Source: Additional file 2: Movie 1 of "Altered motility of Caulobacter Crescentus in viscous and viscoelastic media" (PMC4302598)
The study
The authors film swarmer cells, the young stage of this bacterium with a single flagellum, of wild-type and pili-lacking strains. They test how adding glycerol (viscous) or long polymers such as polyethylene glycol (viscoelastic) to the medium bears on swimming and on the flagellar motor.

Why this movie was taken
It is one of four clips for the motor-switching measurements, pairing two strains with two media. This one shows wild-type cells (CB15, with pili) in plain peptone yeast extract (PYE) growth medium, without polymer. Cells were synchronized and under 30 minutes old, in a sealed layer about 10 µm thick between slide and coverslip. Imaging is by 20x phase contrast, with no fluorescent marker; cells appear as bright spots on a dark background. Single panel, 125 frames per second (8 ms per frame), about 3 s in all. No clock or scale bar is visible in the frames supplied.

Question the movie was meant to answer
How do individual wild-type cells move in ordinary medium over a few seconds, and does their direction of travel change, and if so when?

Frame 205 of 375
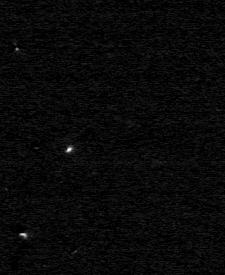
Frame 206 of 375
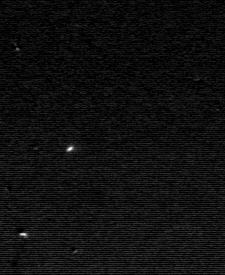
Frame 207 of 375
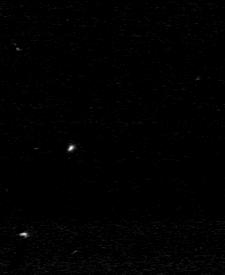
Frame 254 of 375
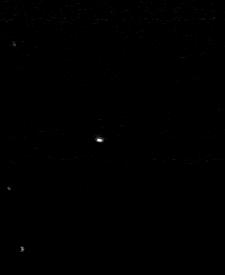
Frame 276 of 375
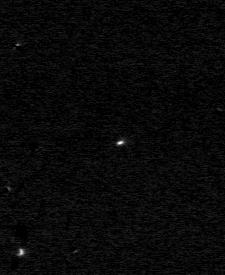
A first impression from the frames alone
Turning cell swings back, leaves its pivot and glides in bursts without rolling. Seen: the crescent turns counterclockwise at about two turns per second until about frame 210 and swings back clockwise. It then travels down roughly along its long axis with its convex side always to the right, at about 0.4 of the swimmer's speed, with near-stops around frames 256-270 and after about 300. Known: a free swarmer's body counter-rotates tens of times per second, so a curved body should change its projected shape. Pilus retraction, generally about a micron per second or slower, is probably too slow for the bursts. Inference: a motor switch peeled a weakly tethered pole free, and thrust then dragged a body still rubbing on or adhering to the glass. The background describes no such powered, non-rolling state between tethered and free.

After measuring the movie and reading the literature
Spinning bacterium breaks loose and slides, apparently without rolling
In one film, one of three bacteria seen spinning on the spot swings back the other way, comes loose and slides lengthwise in spurts while keeping the same curved side in view; what freed it and what drives it cannot be seen.

What cannot be tested comes first: neither flagellum, pili nor glass is visible, and no switch-locked strain was filmed. The cause of release and the source of thrust are therefore inferred, and everything below about release rests on one cell of three that spin in this movie.

That cell, the crescent at lower left, turns counterclockwise about 2.2 times per second for 208 frames around a point near one pole, which itself creeps: a weak polar anchor. After frame 209 it swings about 102 degrees clockwise in roughly 60 ms while its pivot shifts about 4 px. It then leaves, formerly free pole first, at 18.5 µm/s, slows to 4, runs at 19, stops, makes a weaker pulse at 9 and stops again, covering about 12 µm (scale).

Does the body roll? Curvature faces one way in 79 of 80 usable glide frames. A 30-62 Hz wobble test finds nothing over the whole glide but is positive in 4 of 5 windows of one swimmer and 4 of 4 of another. Limits are real: injected wobble of swimmer size is caught 97% of the time over the whole glide but only 31-45% within single bursts; the swimmers are too compact to serve as a curvature control; and curvature peaks at 21 and 27 Hz reach p=0.03 and 0.01 uncorrected. Normal rolling is unlikely, not excluded.

Pili retract about 190 times too slowly, and no neighbour follows the path. Flagellar thrust on a body rubbing or sticking to glass remains the best account, about 65%.

The motor-switch trigger is weaker, about 35%. Neighbour A spins 7.5 turns counterclockwise without reversing or leaving. Neighbour B turns clockwise by about 450 degrees without leaving, so clockwise turning alone does not free a cell. A's steady spin without release fits a switch but is one case. Tether recoil, or a freed pole turning under unchanged thrust, would also give the swing. The stops could be adhesion or motor pauses.

Figure 6 plots the event without a label; Figure 7 pools switch intervals; the text read does not mention it. No repeat appeared in the three other movies, where I noticed no spinning adherent cell. The nearest opened paper shows Vibrio cholerae moving stop-go under flagellar power with pili as brakes, and returning from tether to running, though with rotating bodies. What is left as new is one Caulobacter cell whose release coincides with a reversed swing and whose slide shows no detected roll: a new case of a known kind, worth counting in wild-type, pili-lacking and switch-locked strains.

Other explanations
1) Free near-wall swimming with undetected roll (about 15%): against, 79 of 80 frames with one curvature sign and no whole-glide wobble; for, low power within bursts, one missed swimmer window, curvature peaks at 21 and 27 Hz.
2) Swing from tether recoil, or from turning of the freed pole, instead of a motor reversal (about 50-60% for that step): for, fast and limited to about 102 deg, with release within about 8 frames; against, nothing decisive. 
3) Passive flow or drift (<3%): A circles in place, B stays within a few px, others creep, none follows the 32 px path.
4) Pilus pulling (<3%): 19 against 0.1 µm/s; pili may still brake or anchor at the stops, untested.
5) Stops from motor pauses or brief reversals instead of adhesion (about 40% for the stops): the paper mentions a few cells that paused and resumed; not separable.
6) Processing artefact (<3%): background subtraction alters brightness, but not a 12 µm path, which also appears in Figure 6.

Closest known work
Nearest opened: PMC8282333 (passages), Vibrio cholerae landing. Same: flagellum-driven stop-go near a surface, pili as brake and anchor, and tethered cells returning to running. Differs: species, pili spread along the body, running bodies rotate. Left as new: in one C. crescentus cell, release coinciding with a reversed swing, then a slide with no detected roll.
PMC4624765 (passages): V. cholerae roaming and orbiting need MshA pili; no roll measurement in passages read.
PMC6855561 (passages): tethered P. aeruginosa spin, reverse, attach or detach; detachment scored only as a fate.
PMC6581867 (passages): C. crescentus Tad pili, transient attachment, walking, 1-3 µm moves; retraction 0.1 µm/s.
PMC9568603 (passages): C. crescentus swims 40-60 µm/s and body counter-rotation reverses with the motor.
PMC7568532 (not opened, abstract): rosettes roll near a surface.
PMC7885107 (not opened, abstract): flagellar perturbation activates adhesion.

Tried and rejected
Flow, drift, repeated frames and brightness jumps as causes. Pilus pulling as the motor. Repeats elsewhere: 0 of 3 movies. My first statement that neighbours only creep was wrong for A and B, which spin. Welch spectra were too noisy and were replaced by a permutation-tested periodogram, with injected wobble showing good power over the whole glide and poor power per burst. Curvature as a roll test lacks a rolling positive control. Adhesion and motor pauses could not be separated. One search was refused, so the literature check is limited.

